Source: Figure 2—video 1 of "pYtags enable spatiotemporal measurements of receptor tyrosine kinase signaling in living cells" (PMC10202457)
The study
The authors build a two-part sensor called a pYtag. A chosen receptor carries an added tyrosine motif (CD3ε ITAM); when this is phosphorylated it can bind a fluorescent tandem SH2 domain (ZtSH2), which is otherwise cytosolic. Here the tagged receptor is EGFR.

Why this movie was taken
To use the sensor in a multicellular setting. MCF10A human mammary epithelial cells on soft polyacrylamide (about 0.1 kPa) form round, multilayered clusters. They were kept in growth factor-free medium for 24 h, then treated with EGF (100 ng/mL). Three panels show the same cluster as maximum intensity projections: left, iRFP-ZtSH2 (moves from cytosol to sites of phosphorylated tagged EGFR); middle, EGFR-CD3ε-FusionRed (the receptor); right, ErkKTR-BFP (Erk activity reporter, read as cytosolic relative to nuclear signal; higher means more Erk activity). The clock runs 00:00 to 21:30, apparently min:s; the moment of EGF addition is not marked. Spinning disk confocal. Scale bar 20 µm.

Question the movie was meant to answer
After EGF is added, where and when in the cluster do the EGFR and Erk reporters change, if at all?

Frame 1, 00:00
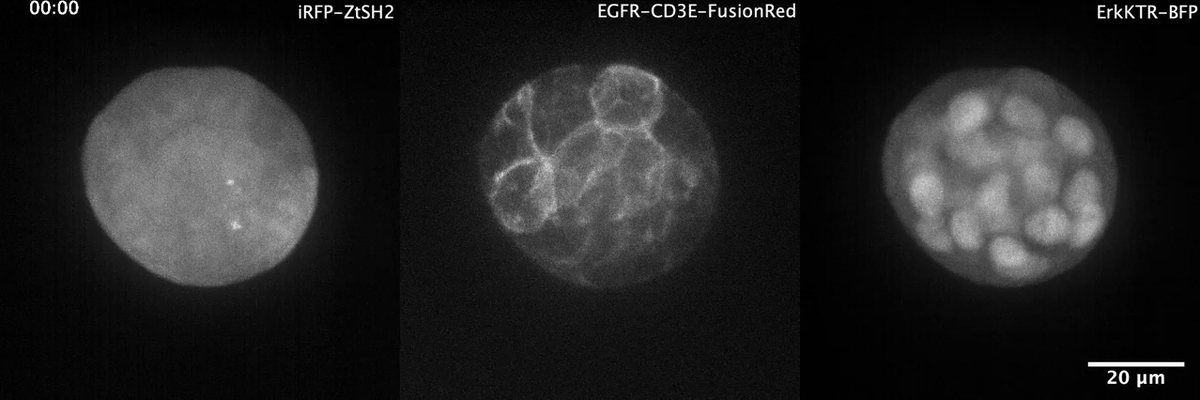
The starved cluster is at rest: its receptors are in place, but little of the pathway downstream is switched on. MCF10A cells are mammary epithelial cells that depend on EGF. Normally EGF pairs EGFR molecules, whose kinase domains then phosphorylate their tails; adaptors bind there and drive Ras, Raf, MEK and finally Erk. The tagged receptor's ITAMs are phosphorylated too, so ZtSH2 should leave the cytosol for active receptors, while active Erk phosphorylates ErkKTR and sends it out of the nucleus.

Here EGFR-CD3ε outlines cells mainly along their contacts, more strongly in some cells than others, and only faintly along the cluster's free surface. ZtSH2 is diffuse through the cells and draws no such outlines, so most of this receptor is probably unphosphorylated. Two or three small ZtSH2 puncta could be endosomes with residual active receptor, or probe aggregates. ErkKTR fills nearly every nucleus above its cytoplasm, which reports low Erk activity throughout, as expected after 24 h without growth factor.

The experiment asks whether EGF, arriving from the medium, activates receptors at the exposed surface, at buried contacts or both, and whether Erk follows everywhere. Because this is a projection, overlying cells blur that depth.

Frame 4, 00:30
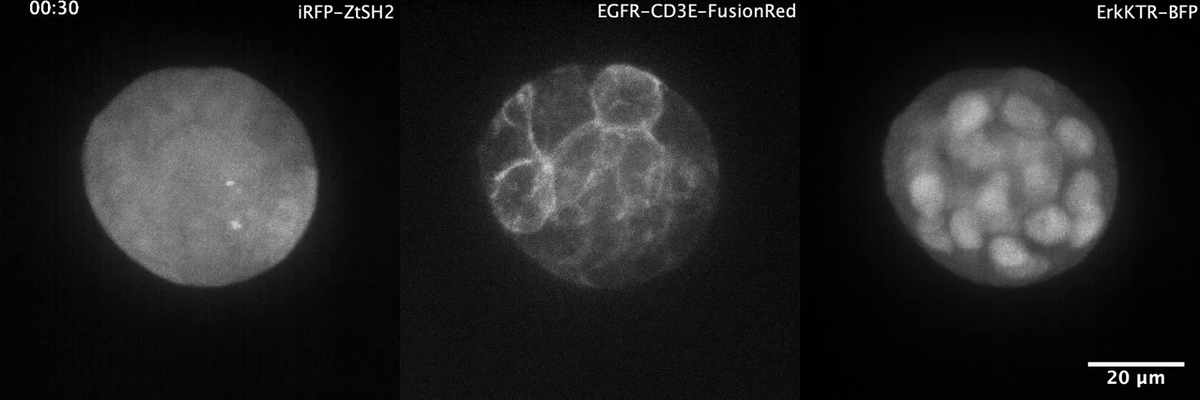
The cluster is still at its starved baseline, with no visible step of the EGFR–Erk pathway switched on in these 30 seconds. ZtSH2 remains diffuse in the cytosol and gathers neither at the free surface nor along the contacts where EGFR-CD3ε is concentrated, so there is no sign of new receptor phosphorylation. ErkKTR stays in the same nuclei, which means Erk remains low throughout.

The two steady readouts say different things. In other cells EGFR is phosphorylated within about a minute of binding EGF, so the unchanged ZtSH2 suggests that EGF has not been added or has only just begun to reach the receptors. ErkKTR would say little this early in any case, because the kinase cascade and nuclear export usually take minutes. The ZtSH2 puncta have barely moved, which fits aggregates or slow endosomes equally well.

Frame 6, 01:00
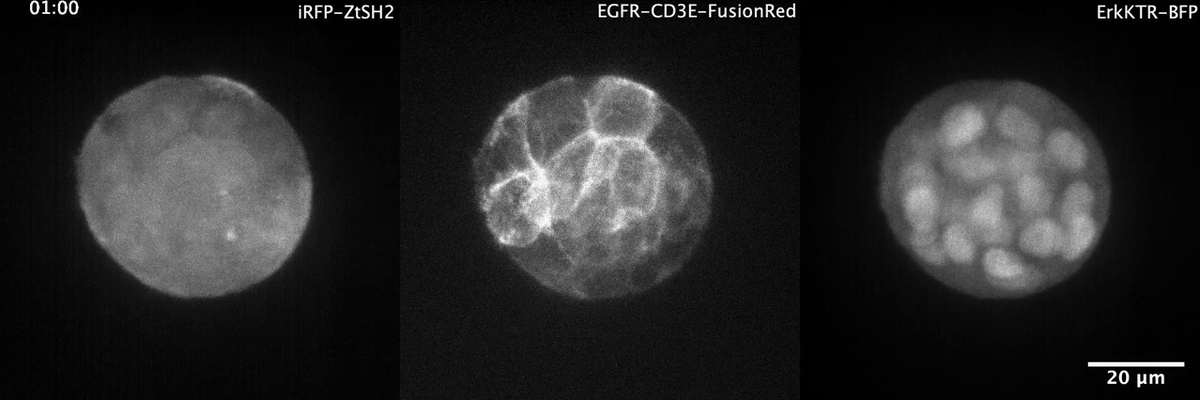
The first receptors are now being phosphorylated, and they lie on the outside of the cluster. ZtSH2 has gathered into a thin rim along the free edge of the receptor-rich cell at the top, and more weakly along the exposed left side, while some cells beneath these edges look dimmer inside, as expected if probe is leaving their cytosol. The whole cluster also jolted by about 3 µm since 00:30, which probably marks the addition of EGF and makes this recruitment very fast. The buried contacts hold more EGFR-CD3ε than most of the free surface, yet ZtSH2 does not outline them. Receptor abundance alone therefore does not set the pattern; EGF has probably met exposed receptors first, either because diffusion inward is slow or because junctions shield the contacts. In an earlier study of MCF10A clusters on soft gels, labelled EGF bound at the periphery but not detectably at cell contacts, even with extra EGFR (PMC8756379).

EGFR-CD3ε brightens by almost half at contacts and surface alike, while the other two reporters do not. That is too fast for synthesis and too selective for a focal shift, so a change in the tag's fluorescence or its illumination is likelier. ErkKTR remains nuclear, so Erk has not visibly responded.

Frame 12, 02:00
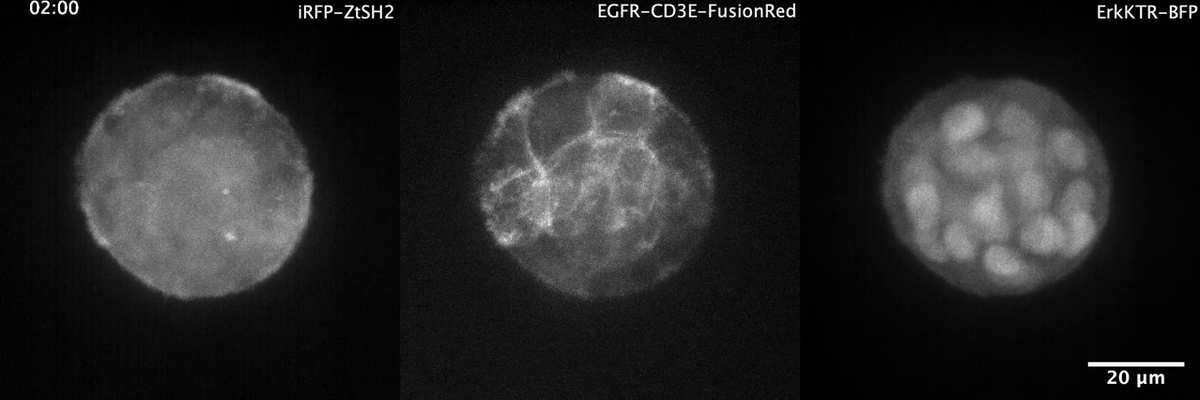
Receptor phosphorylation has spread along most of the cluster's exposed surface. The ZtSH2 rim, at first strongest on the receptor-rich top cell, now also runs patchily down both flanks, and several peripheral cells are darker inside, consistent with probe moving from their cytosol to the membrane. The right flank carries only faint EGFR-CD3ε yet still recruits ZtSH2, while the receptor-rich contacts remain largely unmarked, apart from a faint streak at the left cell's inner border. This strengthens the case that access to EGF, rather than receptor number, sets the pattern.

EGFR-CD3ε has dimmed throughout, back toward its starting level, so this is mostly the end of the brief receptor-only brightening rather than loss of receptor from the contacts. The outer edge has held up better and looks more granular; receptor clustering, early endocytosis or membrane ruffling could roughen it.

ErkKTR still fills the nuclei, but most outer ones have lost roughly a tenth of their contrast while the central ones have hardly changed. That could be the first nuclear export, though it is too small to be sure of Erk activation yet.

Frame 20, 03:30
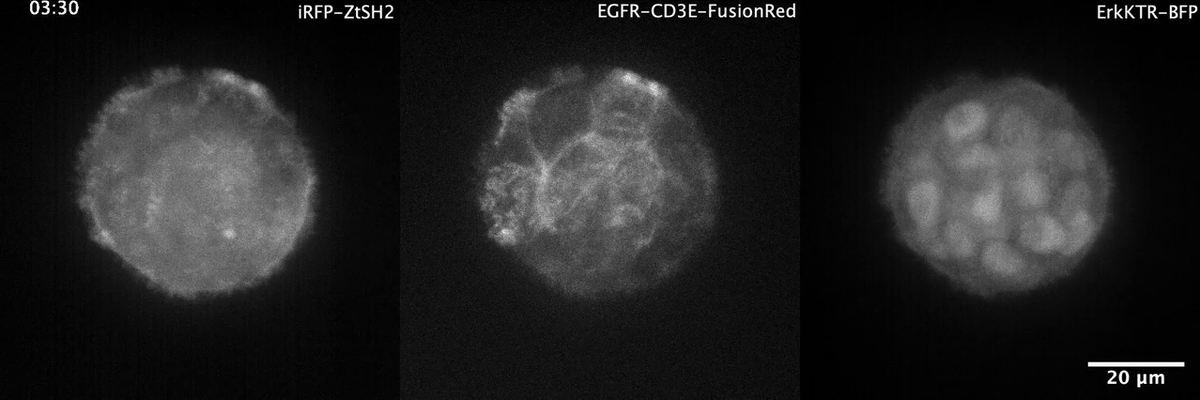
Erk is now switching on, about two minutes after receptor phosphorylation first showed, and unevenly across the cluster. ErkKTR contrast between nucleus and cytoplasm falls most in upper and right peripheral cells, where one nucleus has nearly blended into its cytoplasm, while a central nucleus stays clearly brighter. Bleaching could dim the whole reporter but would not selectively erase that contrast, so nuclear export is the better reading. Some outer nuclei remain bright, so the inward gradient is only suggestive in this projection.

The surface cells are also ruffling: the smooth outline has become ragged, even with cytosolic ErkKTR. This makes membrane movement a likely cause of the earlier granular receptor edge, probably through EGFR-driven PI3K and Rac acting on actin.

ZtSH2 still favours the surface, though a short row of puncta has strengthened near the left receptor-rich cell's inner border. These could be endosomes carrying active receptor or the first active contact sites; most buried contacts remain unmarked.

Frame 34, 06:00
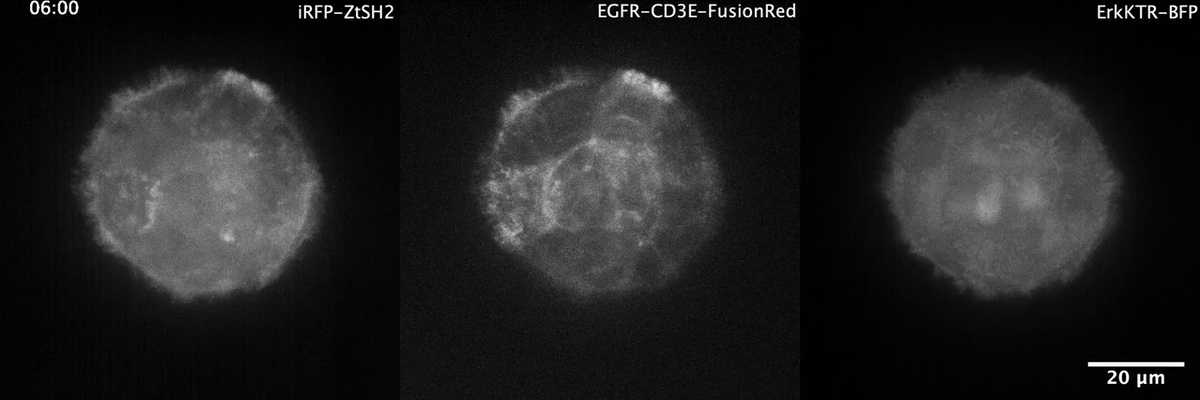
Erk has now switched on across most of the cluster, but two central cells lag. ErkKTR leaves the upper-right nuclei first, then the lower and left ones over roughly the next two minutes, until most blend into their cytoplasm and a few outer ones look darker than it. Two central nuclei stay clearly bright, though slightly weaker. This strengthens the outside-in pattern for Erk: these cells are probably buried, or face the gel, where little EGF reaches their receptors. A projection cannot say which, and an intrinsically slow response remains possible.

Nearly every outer cell responds, including those with faint EGFR-CD3ε. Modest receptor activation may be enough, since the Ras–Erk cascade amplifies its input, but these cells also carry their own untagged EGFR, which neither receptor reporter shows.

ZtSH2 still marks the surface, and the puncta at the left cell's inner border have joined into a short line matching its receptor-rich contact, with more puncta inside that cell. EGF may be seeping into this contact, or active receptor may be entering endosomes there. Surface ruffling is now at its strongest, with fine protrusions all around the edge and the cluster's outline enclosing about 7% more area than at rest.

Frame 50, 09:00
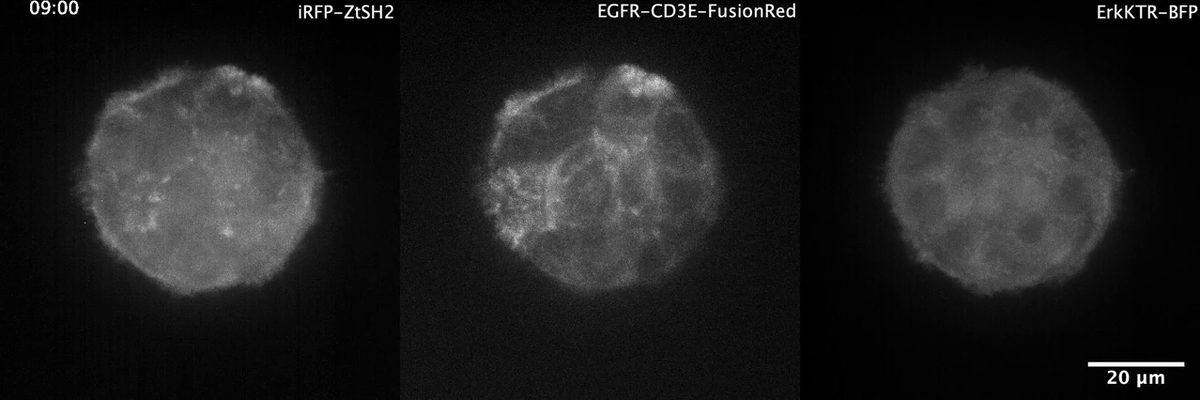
Erk is now switching on in the last two central cells, so nearly every visible cell has responded. ErkKTR drains from both central nuclei over the same minutes, passing the halfway point at about 08:00–09:00, some four to five minutes after the first outer nuclei. By 09:00 they stand out only weakly from their surroundings. Meanwhile the outer nuclei go from blending in to clearly darker than their cytoplasm, so Erk activity there kept building. The centre was therefore delayed by several minutes, not unresponsive.

ZtSH2 still favours the free surface, but two small spots now mark the inner corners of the top cell, where it meets the central cells and EGFR-CD3ε is also concentrated. This is the first sign of active receptor at these deeper junctions, at contacts or in endosomes. ZtSH2 still does not outline the contacts further in, so inner Erk may need only a few active receptors, below what this probe shows above its cytosolic background; a signal relayed from outer cells is possible but untested here.

In the left cell, the ZtSH2 line breaks into scattered puncta, which favours endosomes carrying active receptor over a stable active contact, as I had allowed earlier. The surface is also less ragged, so ruffling is probably subsiding, as it often does after an acute EGF burst.

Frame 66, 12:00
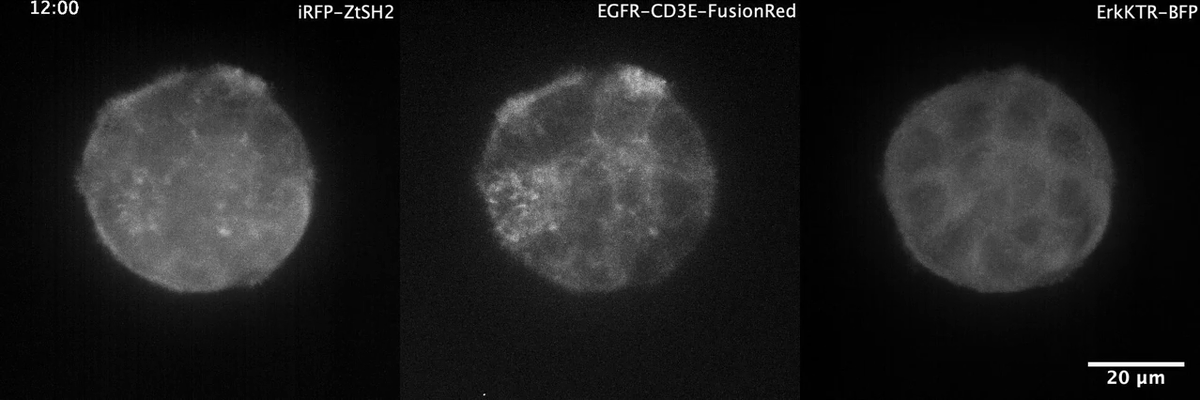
The whole cluster now has Erk on, including its centre, while active receptor is probably moving from membrane into endosomes. The two late central nuclei matched their cytoplasm by about 10:00–11:00 and are slightly darker than it by 12:00. The outer nuclei stay clearly dark, so Erk activity is being sustained there.

In the receptor-rich left cell, the EGFR-CD3ε line along its inner contact fades and the signal becomes mostly puncta; smaller puncta also appear in central cells as their contact outlines weaken. Endocytosis would explain both, though a focal shift could contribute to the fading. ZtSH2 marks about two in five of the left cell's brightest receptor spots, no fewer than at 09:00, so much of this internalized receptor is probably still phosphorylated.

ZtSH2 keeps its patchy surface rim, now somewhat weaker on the top cell, and the spots at that cell's inner corners persist. A faint ZtSH2 streak is also beginning along a receptor-rich contact right of the centre. Active receptor is therefore reaching, or becoming detectable at, deeper junctions some ten minutes after it lit the surface. The outline is now nearly smooth, supporting the earlier reading that ruffling was a transient response, even though Erk remains on.

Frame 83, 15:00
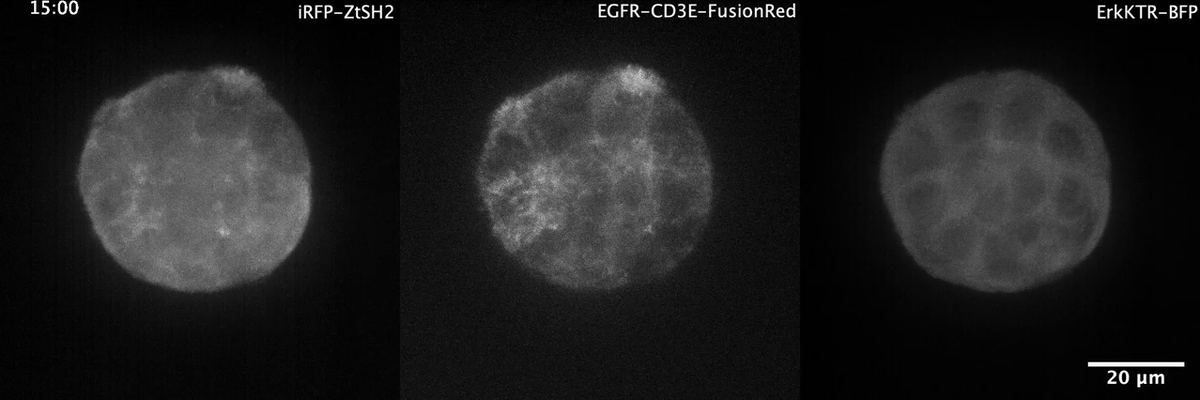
Receptor signalling is falling at the surface but has become visible inside the cluster, while Erk stays on. The ZtSH2 rim fades gradually, most clearly along the upper-left free edge, where the smooth EGFR-CD3ε line also thins into a patchier band. Loss of both suggests receptor leaving that membrane, probably by endocytosis. The top cell's receptor-rich cap persists, yet ZtSH2 there weakens, which hints at dephosphorylation as well. Probe bleaching is an unlikely cause, since ZtSH2 in the cluster's interior hardly dims over the same minutes.

A receptor-rich contact right of the centre has sharpened, and ZtSH2 now runs along it as a continuous line about 10% above its surroundings. EGF has probably reached this contact late, though active receptor from deeper planes could also project there.

In the left cell, EGFR-CD3ε changes from discrete puncta to a coarser mesh. The largest dark space in it matches the nucleus that excludes ErkKTR, so much of this pattern is receptor lying around the nucleus. ZtSH2 still follows these structures about as well as at 12:00, so internalized receptor is not obviously losing phosphorylation.

ErkKTR remains excluded from outer nuclei and, more weakly, central ones. Amplification probably lets the remaining active receptors sustain Erk.

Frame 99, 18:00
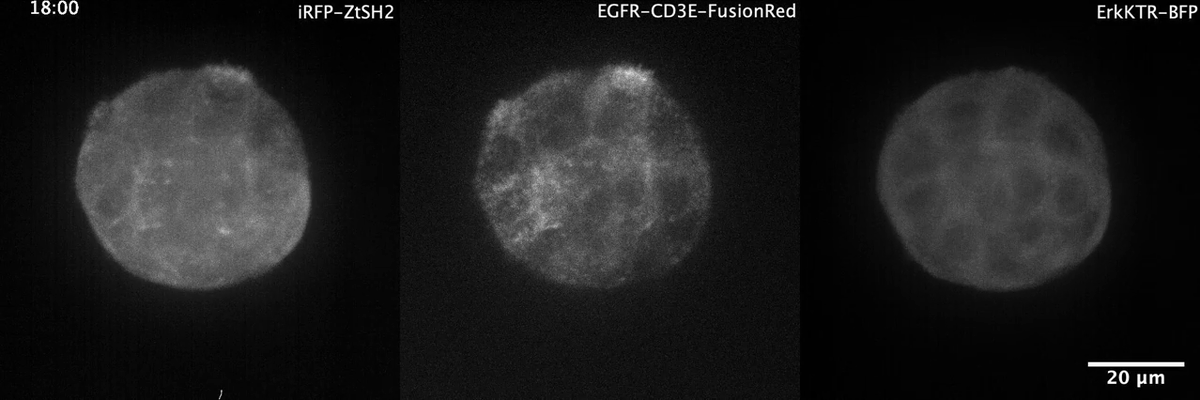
The cluster is holding Erk on while receptor activity at its surface stays low. ErkKTR dims everywhere, probably from bleaching, but the outer nuclei stay darker than their cytoplasm and the central ones weakly so. No cell visibly refills its nucleus, so there is no sign yet that feedback is shutting Erk off. That fits earlier work in which MCF10A cells carrying extra EGFR kept Erk on for two hours on soft gels, where parental cells gave only a brief pulse (PMC8756379).

In the left cell, EGFR-CD3ε thins over the nucleus and outer side and persists mostly toward the inner side. Its centre of mass shifts inward by about half a micrometre in these three minutes. Inward endosome traffic would fit, but a focal shift could contribute.

The ZtSH2 line on the receptor-rich contact right of the centre holds steady at the strength it reached by 15:00, while the upper-left surface rim fades further, to near its interior level. Active receptor is thus no longer mainly a surface feature. The top cell keeps its receptor-rich cap and a thin, now stable ZtSH2 rim, so some surface receptor apparently remains phosphorylated and could help sustain Erk.

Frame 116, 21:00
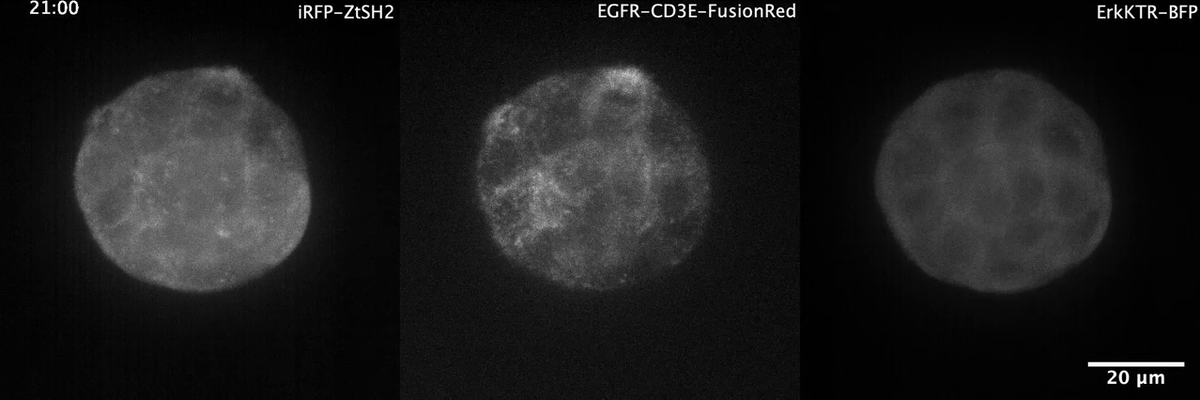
The cluster has settled into a sustained state, with Erk still on and low, steady receptor activity at a few sites. ErkKTR keeps fading evenly, probably by bleaching, which makes the weakly dark central nuclei harder to judge, but the outer nuclei stay darker than their cytoplasm and none visibly refills.

In the left cell, EGFR-CD3ε gathers gradually into a granular mass on the inner side while the outer part thins, strengthening the case for endosomes moving inward. In its upper neighbour, the edge-hugging signal breaks into clumps. ZtSH2 still marks roughly two in five of the left cell's brightest receptor spots, and clusters with the inner mass, so an appreciable part of this internalized receptor apparently stays phosphorylated. In other cells, endosomes carry EGFR to a phosphatase-rich zone near the nucleus (PMC7889693); no such loss is evident here yet.

The top cell's cap persists, but a dark space beneath it, faint before, becomes distinct in EGFR-CD3ε from about 19:00. It roughly overlies the nucleus, so nuclear movement or a focal shift is likelier than a vacuole. The receptor-rich contact right of the centre keeps a faint, unchanging ZtSH2 line, so active receptor persists there while the surface rim stays weak.

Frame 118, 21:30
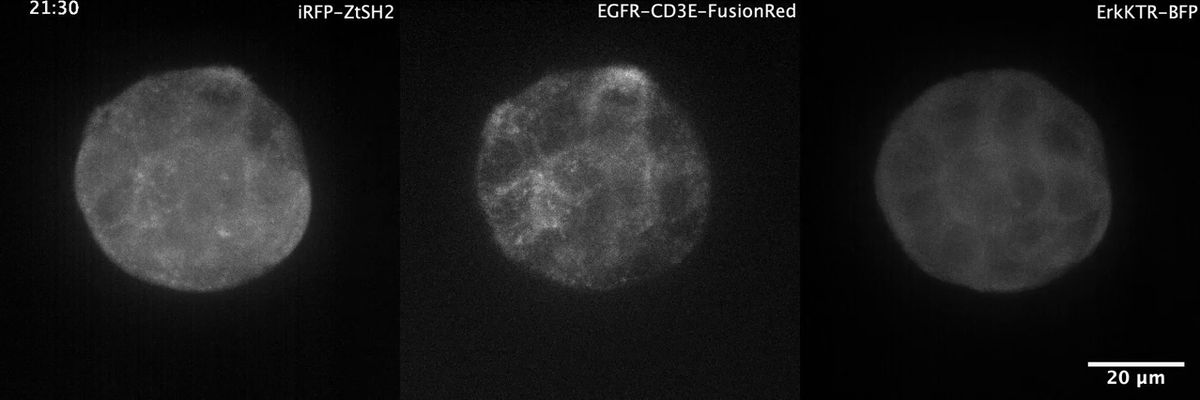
The cluster did not visibly change state in these last 30 seconds, so the movie ends with Erk still on and modest, localized receptor activity. ErkKTR remains excluded from the outer nuclei and weakly from central ones, with no nucleus refilling. EGFR-CD3ε keeps its granular mass in the left cell, clumps in the upper neighbour and cap on the top cell. ZtSH2 still marks puncta in and around the left cell's inner mass, the contact right of the centre and a thin rim on the top cell. Endosome traffic is probably continuing, but too slowly to show in this interval.

Over the movie, receptor phosphorylation appeared first at the free surface and Erk followed within minutes, reaching the last central cells several minutes after the outer ones. Detectable ZtSH2 at deeper junctions came later still, from about 09:00, and remained weaker than the early surface rim. Limited EGF access probably explains that order. The two reporters have different sensitivities, so a weak ZtSH2 signal in the centre does not mean that receptors there do too little to drive Erk.

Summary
EGF activates EGFR, whose phosphorylated ITAM tags recruit ZtSH2 from the cytosol; Ras–Raf–MEK signalling then activates Erk, which drives ErkKTR out of nuclei. At 00:00–00:30 the starved cluster was at rest, with diffuse ZtSH2, receptor concentrated at contacts and ErkKTR in nuclei. A 3 µm jolt between 00:30 and 01:00 probably marks EGF addition. By 01:00 ZtSH2 gathered at the free surface, and by 02:00 it marked most of that edge. Outer cells were clearly losing nuclear ErkKTR by 03:30 and most had responded by 06:00; the last central nuclei passed halfway at about 08:00–09:00, matched their cytoplasm by 10:00–11:00 and were slightly darker by 12:00. The surface ruffled transiently, from about 02:30 with a peak near 05:00–06:00. ZtSH2 spots appeared at deeper junctions by 09:00 and a faint line on one inner contact from about 12:00. From 09:00, the left cell's receptor became punctate and later massed on its inner side, probably through endocytosis, with ZtSH2 still on part of it. The surface ZtSH2 rim weakened by 15:00, yet Erk stayed on to 21:30. Limited EGF access to buried receptors probably explains the outside-in order.

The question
The movie answers this well for one cluster. Both reporters change. ZtSH2 marks the free surface from 01:00 and most of it by 02:00, while receptor-rich inner contacts lag: the left cell's inner border is marked from about 03:00, the top cell's inner corners by 09:00, and one contact right of the centre from about 12:00, where it stays to the end. Erk rises in outer cells by 03:30, in most cells by 06:00 and in the last central cells at about 08:00–09:00, four to five minutes after the first outer ones. A maximum projection cannot place central cells in depth or exclude weak activity there. EGF addition is unmarked, so delays rest on the jolt, and one cluster without an untreated control cannot establish the cause. Earlier work on MCF10A clusters on soft gels found EGF bound at the periphery but not detectably at cell contacts (PMC8756379), which supports limited access.

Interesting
1. Central cells activate Erk before ZtSH2 draws any clear line on central contacts. A few active receptors, untagged endogenous EGFR or a relay from outer cells could explain this; EGFR ligands do spread Erk activity between cells in collective migration (PMC8548211). The order is fairly certain, its cause is not. Imaging optical sections while blocking ligand shedding or EGFR kinase, and staining phospho-EGFR, would help separate these.

2. Outer cells ruffle from about 02:30, most at 05:00–06:00, and are nearly smooth by 12:00, while Erk stays on. Actin remodelling may follow a briefer PI3K–Rac signal. The ruffling is clear; the pathway is a guess. PI3K or Rac inhibitors with an actin marker would test it.

3. The left cell's EGFR-CD3ε becomes punctate and shifts inward by about a micrometre, yet ZtSH2 stays on about two in five of its brightest receptor spots from 05:00 to the end, while the surface rim fades. Internalized receptor may keep signalling and help hold Erk on. I am fairly sure of the steady association, less that every spot is an endosome, given the projection. Rab5 markers, dynamin inhibition and late EGFR kinase inhibition would test it.

